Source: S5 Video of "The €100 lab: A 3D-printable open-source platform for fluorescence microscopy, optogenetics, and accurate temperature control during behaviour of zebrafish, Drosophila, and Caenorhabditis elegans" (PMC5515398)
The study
The authors build FlyPi, a low-cost modular microscope and behaviour rig made from 3D-printed parts, a Raspberry Pi camera, LEDs and an Arduino, and try it out on small model animals.

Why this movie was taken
It is a test of the rig's fluorescence mode on a live animal. A second-instar Drosophila larva expresses the calcium sensor GCaMP5 in its muscles (Mef2-Gal4; UAS-myr::GCaMP5; brighter when calcium rises). It is free to crawl in tap water between a microscope slide and a cover slip. Excitation is a 410 nm LED with theatre-lighting filters; there is no optical sectioning. The movie is a single greyscale panel, probably the green channel. Video was recorded at 42 Hz and down-sampled fourfold in time for analysis; the frame interval of this file is not stated, and many frames are duplicates. No scale bar or clock.

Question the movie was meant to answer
Can this rig follow muscle calcium signals in a moving larva, and if the fluorescence changes, where along the body and when?

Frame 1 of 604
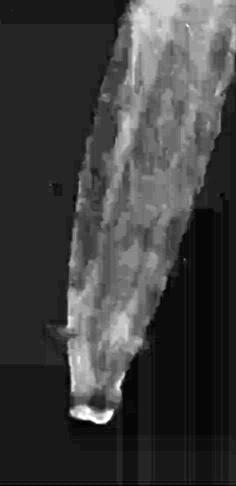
A Drosophila larva crawls by squeezing its segmented body wall in sequence. Each half-segment carries about 30 muscles, each a single multinucleate fibre attached to the cuticle, and motor neurons in the ventral nerve cord drive them through glutamatergic synapses. Depolarisation opens voltage-gated calcium channels in the muscle membrane, calcium also leaves internal stores, and the fibre shortens. In forward crawling, other work shows this wave passing from tail to head; in backward crawling it runs the other way. Mef2-Gal4 puts membrane-tethered GCaMP5 in these muscles, and also drives visceral and heart muscle (PMC11730430). Shortening packs more sensor into each area even without calcium. Moreover, GCaMP excited near 410 nm is in other work almost insensitive to calcium (PMC11957252), so with this light source brightness alone will not prove a calcium rise.

At this moment the larva lies extended, with part of its body beyond the field. Long pale streaks along the trunk could be rows of longitudinal muscle, tracheal trunks or deeper tissue; this first frame is too coarsely compressed to tell. No single trunk segment stands out as a contracting band. The narrow free end carries the strongest signal, a cap beyond a darker zone, which could reflect active terminal muscles, folded tissue or cuticle autofluorescence. Whether this end is head or tail is not yet clear, and one frame cannot show a wave.

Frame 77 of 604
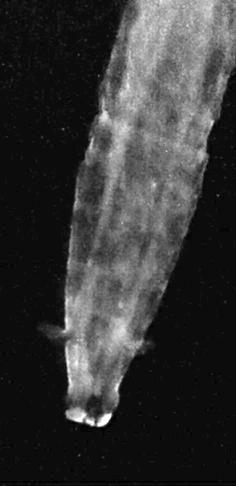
The larva starts a peristaltic wave that travels along its trunk toward the free end. The body wall is quiet at first, then a bright patch appears at one flank near the edge of the field. It is soon matched by one on the opposite flank, and by now both flanks are notched and lit about a quarter of the way down the visible trunk. The flanks behind have smoothed and dimmed, so those segments are probably relaxing as the next ones shorten.

Such a relay fits motor neurons on both sides of the nerve cord firing segment by segment. The GCaMP5 rise is strongest at the flanks, where muscle is seen edge-on and wall folds, so calcium and bunching remain mixed.

The free end has barely moved and its cap was bright beforehand, so the cap does not report this wave. The paired side projections could be anterior spiracles; if so, this is the head and the wave is a forward one.

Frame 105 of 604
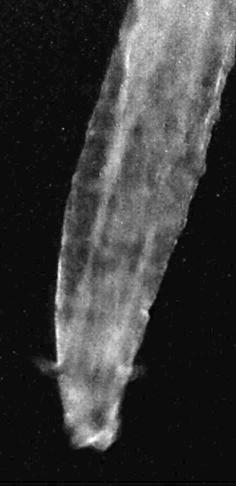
The larva carries its wave through to the narrow end and turns it into a step. The lit flank notches join into a thin band across the trunk, which is handed from one segment border to the next toward that end. Midway two neighbouring borders are lit together, so adjacent segments overlap in contraction, as expected if motor neurons fire in staggered bursts. Behind the band the trunk smooths and lengthens again, so those muscles are probably relaxing. By now only a small notch remains on one flank, just behind the side projections.

The tip advances during the wave, but the projections advance more, so the end segments have shortened. A wave running toward the leading end supports forward crawling, with this as the head and the projections as likely anterior spiracles.

The cap tilts, then dims and blurs late. The head is probably folding or leaving focus, so this need not be a calcium fall. The narrow bands likewise mix GCaMP5 signal with folded wall.

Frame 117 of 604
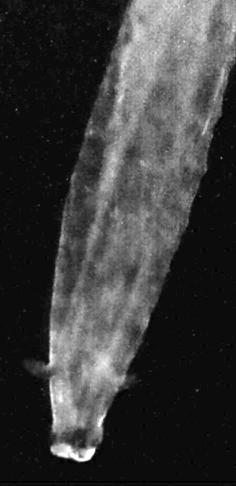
The larva finishes its step with a glide of its interior, and the head is pushed out with it. Between nearly still flanks, tissue all along the visible trunk slides headward together, most of the way as far as the head tip advances, while the presumed anterior spiracles stay at nearly the same level. The front slows first and the rear interior is still moving. The sliding tissue is probably gut and other viscera, visible through sensor in visceral muscle (Mef2-Gal4 drives there too, PMC11730430) or autofluorescence.

In other work, the head extends and the tail contracts in a piston phase between waves, when most of the centre of mass moves (PMC10409504). The tail is out of view, so its pull is a guess, but it would supply the fluid pressure that lengthens the front segments as their muscles relax. The last flank notch fades early and no new contraction band follows, so the body wall in view is between waves.

The cap regains its strong, sharp signal as the head extends, with the dark zone reopening behind it. This supports folding or lost focus as the cause of its earlier dimming. A calcium rise in head muscles remains possible, but the brightness persists once extension slows, which fits exposed, bright tissue better than a brief twitch.

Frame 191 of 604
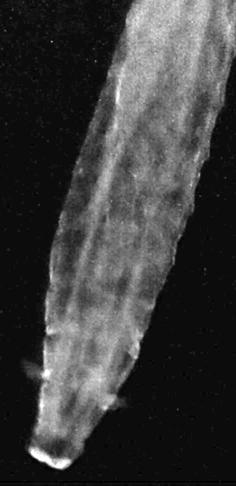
The larva breaks its pause with a second wave, again running toward the presumed head, so it is crawling in repeated strides. Bright notches enter on both flanks and move forward. Two neighbouring borders light on one flank, then a thin band spans mid-trunk, and now the lit notches sit just behind the presumed anterior spiracles. The trunk behind is smooth again, consistent with relaxation. This wave passes the quarter-trunk level roughly 80 to 90 frames after the first, as expected if the nerve cord's motor circuits restart the sequence each stride.

The wave covers more trunk per interval in its second half. The head barely moves until the band reaches mid-trunk, then advances and swings to one side, with the spiracle on the outer side moving further forward. Unequal contraction of left and right head and thoracic muscles probably steers it.

The spiracle bases also brighten, but pulled-in wall could do this without calcium. The cap stays bright throughout both rest and wave, so it still does not track the wave.

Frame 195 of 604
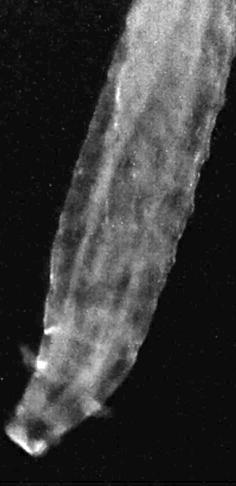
The larva turns the end of its second wave into a head bend, by shortening the front segments on one side only. On the inner flank, the presumed spiracle is drawn back toward the lit notch behind it, while its partner on the outer flank moves slightly forward. The tip swings sideways and slightly back, so this is steering more than a forward step, and the trunk behind stays nearly still.

The GCaMP5 signal becomes lopsided too. The inner notch and spiracle base brighten, while the outer notch fades and that flank smooths. This fits motor neurons on the inner side continuing to drive thoracic muscles as the outer side relaxes and is stretched; in other work, larvae bend by such left-right asymmetry. However, a bend also folds the inner wall and thins the outer one, so calcium is probable but not proven.

The cap narrows and the dark zone behind it becomes a rounded patch, probably because the head tilts or rolls.

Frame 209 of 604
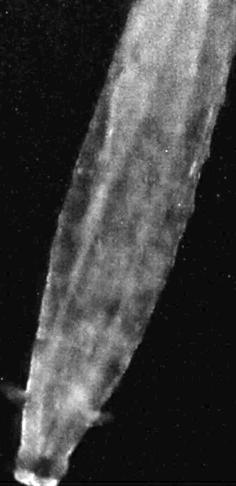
The larva releases its head bend while its interior slides forward through the whole trunk, so this is also the glide that ends the second stride. The bend first deepens slightly, with the inner notch and spiracle base still bright. Interior tissue then moves headward almost simultaneously from rear to front, while the trunk flanks shift little. The inner spiracle jumps forward and slows, its partner on the outer flank barely moves, and the tip extends and swings back toward the body axis. As after the first wave, a tail contraction out of view could push the viscera and fluid forward, and relaxing inner muscles would let that side lengthen most.

The bright spots fade in sequence: the spiracle base goes as the inner wall lengthens, and the notch behind it lingers until the end. Motor drive to the inner thoracic muscles has probably ended, although unfolding would dim these spots too.

The inner edge ahead of the spiracle stays bright while lengthening, and a diffuse patch strengthens near the outer spiracle. Calcium is possible, but head roll or the sliding interior could also bring brighter tissue under the wall here. The cap stays bright through bend and release.

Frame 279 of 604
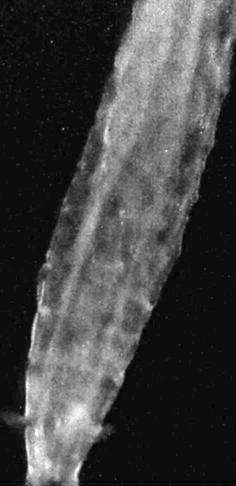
The larva drives a third forward wave along its trunk, so the motor circuits keep restarting the stride after the head bend. The interior finishes its forward glide in roughly the first ten frames, and flank notches enter from the rear with almost no pause. The notches become paired and move headward, speeding up; they now lie about two-thirds of the way down, while the trunk behind has largely smoothed. This wave reaches the quarter-trunk level roughly 80 frames after the second, close to the previous spacing.

Midway, one notch on the former inner flank briefly outshines its partner, then fades as the next borders light. Muscles there may be more active, but a slight roll or deeper fold could also explain it.

The presumed spiracles stay almost still until the last part, then shift forward as the head leaves view, probably pushed by the advancing trunk and fluid pressure. The patch near the outer spiracle and the bright inner edge persist through rest and wave, so fixed tissue or viewing angle now seems likelier than a calcium transient.

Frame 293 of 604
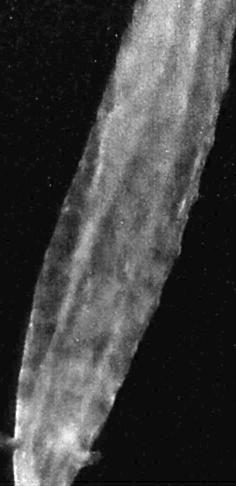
The larva completes its third stride: the wave reaches the front segments, then the interior of the whole trunk glides headward between nearly still flanks. The lit notches advance to just behind the presumed anterior spiracles and join briefly in a faint band across the body. The spiracle on the former inner flank moves forward with the wave and then stops. Its partner waits and follows only as the border behind it relaxes, so the front tilts briefly toward the outer side and then realigns. The two sides therefore shorten and lengthen slightly out of step at the front. The glide begins as the band fades, as in the earlier strides, which fits a repeating piston phase that extends the head after each wave.

The GCaMP5 signal fades unevenly. The former inner notch goes first, while the outer one stays as a bright point and then weakens. The point is still lit as the front realigns, so it may be a leftover fold rather than sustained calcium, although slow calcium clearance or sensor decay is possible.

The flanks behind are smooth with no new band entering, so the body wall in view is between waves.

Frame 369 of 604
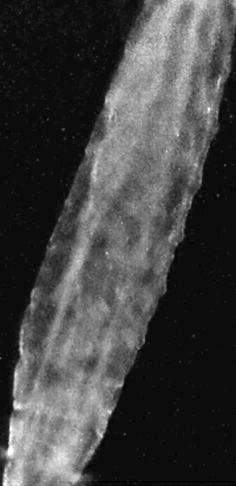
The larva launches a fourth forward wave within about a dozen frames of finishing the third, just as its interior completes the last glide. A lit notch enters from the rear on the former inner flank and is then matched on the other side. A thin band links them as they move headward. The wave reaches the quarter-trunk level roughly 80 frames after the third, so the nerve cord's motor circuits are keeping a nearly steady stride rhythm. It advances evenly through the rear half, then covers more trunk per interval, as the second wave did, and now lies just behind the presumed anterior spiracles, with the flanks behind mostly smoothed.

The former inner flank again carries the brighter notch in mid-trunk. Its return on the same side while the trunk stays straight makes a fixed roll or deeper fold likelier than a one-off rise in muscle calcium, though a real left-right difference in activity remains possible.

The spiracles hold still until the last part, then slide forward, probably pushed by the advancing trunk and fluid pressure. The trunk interior barely moves except where the wave passes, unlike during the glide between waves.

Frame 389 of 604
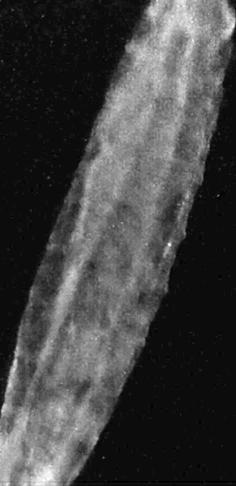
The larva ends its fourth wave with a brief one-sided contraction of the front segments, then glides its interior forward as a fifth wave starts at the rear. Behind the presumed spiracles, the notch on one flank fades and that wall smooths. Its partner, on the same flank as the earlier head bend, brightens and stays lit, and the front leans that way. Motor neurons probably drive the thoracic muscles longer on the bending side. The sharp notch sits where the wall is creased, so the GCaMP5 signal there remains mixed with folding.

That notch barely advances while lit, then disappears quickly as the wall straightens. Loss of the signal with the crease favours unfolding as a large part of the dimming. Meanwhile tissue along the whole trunk interior slides headward together, by about half a stride, while mid-trunk flanks shift little. The rounded rear of the body comes into view as this happens, so for the first time the tail is seen advancing with the interior. This fits the piston phase described in other larvae, in which tail and head move concurrently (PMC9199175).

A notch now lights on one rear flank, so another stride has begun almost without pause. A bright patch on the opposite tail flank could belong to the wave or to tail tissue itself.

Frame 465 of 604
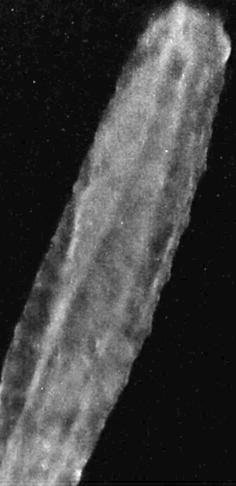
The larva carries its fifth wave headward through its body wall, then begins another glide that hauls its tail into view. At first the tail and interior finish the previous glide together. The tail then holds nearly still, and so do wall and interior alike, except where the wave is crossing. The front wall moves forward only as the wave reaches it. Near the end, with the wave at the front, tail and trunk interior start forward together again while the mid-trunk flanks stay in place. Wall and viscera therefore take the same stride at different times: the wall segment by segment, the interior mostly in one slide.

Two neighbouring creases are lit together on one flank, and the other side joins while the wave is still in the rear part of the trunk. They probably bracket the shortened segment or two under motor drive. GCaMP5 signal peaks at these creases rather than evenly between them, so folding still adds to any calcium rise. The wave covers more trunk per interval in its second half, and the wall behind smooths.

By now only a small bright point remains at the front. The bright patch on one tail flank persists throughout, so it is probably fixed tail tissue.

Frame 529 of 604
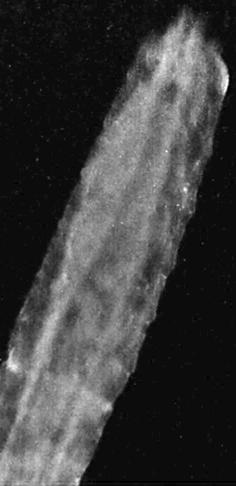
The larva starts its sixth stride at the tail, and for the first time the frames show a wave run headward with the whole tail in view. This strengthens the forward-crawling reading. The tail is drawn forward quickly, and the interior of mid-trunk and front slides with it at the same time, by roughly half as much or less by the front, while the mid-trunk flanks stay still. Posterior segments are therefore shortening, probably driven by the most posterior motor neurons, and viscera and fluid are probably pushed forward ahead of them. Other work describes this coupling of tail and head as the piston phase (PMC9199175). The tapered tip then lengthens backward again while the tail holds its place, suggesting relaxation under fluid pressure.

Only after this slide does the wave travel. Two neighbouring creases light on one flank, the other flank joins more faintly, and the pair moves headward fairly evenly, then covers more trunk late on. Both sides stay level across the body axis, as expected if left and right motor neurons are coordinated. The GCaMP5 signal remains strongest at the creases with darker wall between, so it still mixes calcium with folding. By now a faint band spans the front trunk and the rear flanks have smoothed.

The bright tail patch keeps its signal after the wave has left, supporting fixed tissue.

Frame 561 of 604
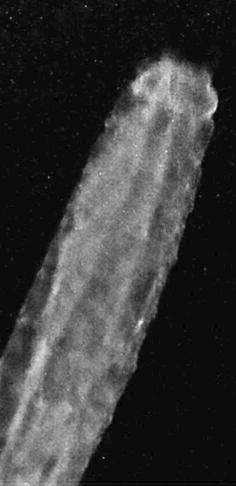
The larva carries its sixth wave out of view toward the head, rests very briefly, then starts a seventh stride with the tail and interior moving forward together. The front-trunk bands leave in the first third of the interval, while the tail holds still and the rear flanks stay smooth, so the rear muscles are probably relaxed. The tail then moves forward, slowly at first and faster after, its tapered tip drawing in to a blunt end. Interior tissue slides headward all along the trunk at the same time, about half as far in mid-trunk as at the tail, while the mid-trunk wall hardly shifts. Posterior motor neurons are probably contracting the terminal segments, and their squeeze would push viscera and fluid headward.

A second bright patch now appears on the opposite tail flank, where the wall bulges behind a new notch. GCaMP5 may be reporting calcium there, but bunching muscle would look similar. Its partner stayed bright through rest and shortening, so it remains probably fixed tissue. A small point also stands out on one mid-trunk flank, well ahead of the shortening; it has no partner or notch, and a point on the same part of the body appeared in earlier glides, so it is probably muscle or wall turned edge-on each time.

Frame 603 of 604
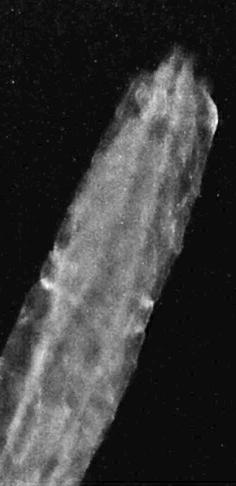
The larva sends its seventh wave from the tail to mid-trunk, so each stride shown from its start begins posteriorly. In the first few frames the rear is still hauled forward and the trunk interior finishes its glide with it. The rear then holds, while the tapered tip quickly lengthens back out, probably under fluid pressure as terminal muscles relax. After that, mid-trunk and front barely shift, since the wave has yet to reach the front.

Two neighbouring creases light first on one flank, the opposite flank joins more faintly, and the pair moves headward level across the body axis. A faint band briefly extends inward from the brighter crease. Motor neurons probably drive both sides in step, so the weaker side may reflect viewing angle or shallower folding.

The second tail patch fades as the tip extends, so it was tied to contraction, through calcium, bunching or both; its partner stays bright, as fixed tissue would. The movie thus locates and times GCaMP5 brightening along the body, but with the signal concentrated at creases, it cannot separate calcium from folding.

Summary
Larval body-wall muscles shorten segment by segment, probably driven by staggered motor-neuron bursts in the ventral nerve cord. Membrane-bound GCaMP5 is meant to brighten as calcium rises, but shortening and folding also concentrate it. The frame interval is unknown, so times are frame numbers.

The larva made seven waves, all toward the presumed head, roughly 80 to 90 frames apart. The first reached the quarter-trunk level by about frame 77 and the front by 105. The second ended in a one-sided head bend (191–195), released by 209; the third reached the front by 293. The fourth neared the front by 369 and ended in another front bend before 389. The whole tail was in view from about 465, and the sixth and seventh strides visibly began there. The last frame catches the seventh wave at mid-trunk.

Each stride has two phases. During the wave, motion is confined to the segments being crossed. Between waves (about 105–125, 197–217, 285–303, 376–397, 457–479 and 545–569), the trunk interior slides headward almost all at once, by roughly half a stride or more, while mid-trunk flanks stay nearly still. The head re-extends in the early glides, and the tail is drawn in during the later ones.

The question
The movie answers this partly. The rig clearly follows changing fluorescence in a crawling larva. Paired flank patches, sometimes joined by a faint band, move from tail toward presumed head with each contraction (77–105, 279–293, 369, 529, 603). Flank creases can reach about twice their resting signal, whereas the trunk centre brightens only about 5–13% as the wave passes. The front segments also brighten on one side during bends (191–195, 389).

What the change reports is less certain. The signal peaks at creases and dims as they open, as at 389. In other work, plain muscle GFP also brightens as larval segments shorten (PMC3156121), and GCaMP excited near 410 nm is almost calcium-independent (PMC11957252). Folding, bunched sensor and edge-on muscle could therefore explain most of the change. Calcium surely rises in contracting muscle, but neither its size nor its timing relative to shortening can be extracted. A longer excitation wavelength near 480 nm, alternated with 410 nm as reference, would test it. The cap does not track the waves consistently, and one tail patch does not track them at all.

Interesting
The wave often covers more trunk per interval in its front half (191, 369, 465). Tissue ahead creeps forward too slowly to explain most of this, so shorter intersegmental delays or longer segments are likelier. Other work disagrees: newly hatched larvae show shorter delays at both ends of the abdomen (PMC3616270), third instars a nearly constant speed (PMC9199175). Tracking each segment border in body coordinates would decide.

Two waves end in one-sided contraction at the front (195, 389), on the same flank. Asymmetric anterior contraction drives head sweeps in other larvae (PMC3156121); here thoracic circuits may prolong drive on one side. The bends are clear; the neural cause is a guess. Silencing thoracic motor neurons on one side would test it.

The interior glides between waves while the wall waits. This matches the piston phase known from other larvae, in which tail and head move together (PMC9199175, PMC10409504). I am confident of the sequence. That the sliding tissue is gut, and that tail contraction pushes it, are likely but not shown; a gut-specific label, with and without the cover slip, would help.

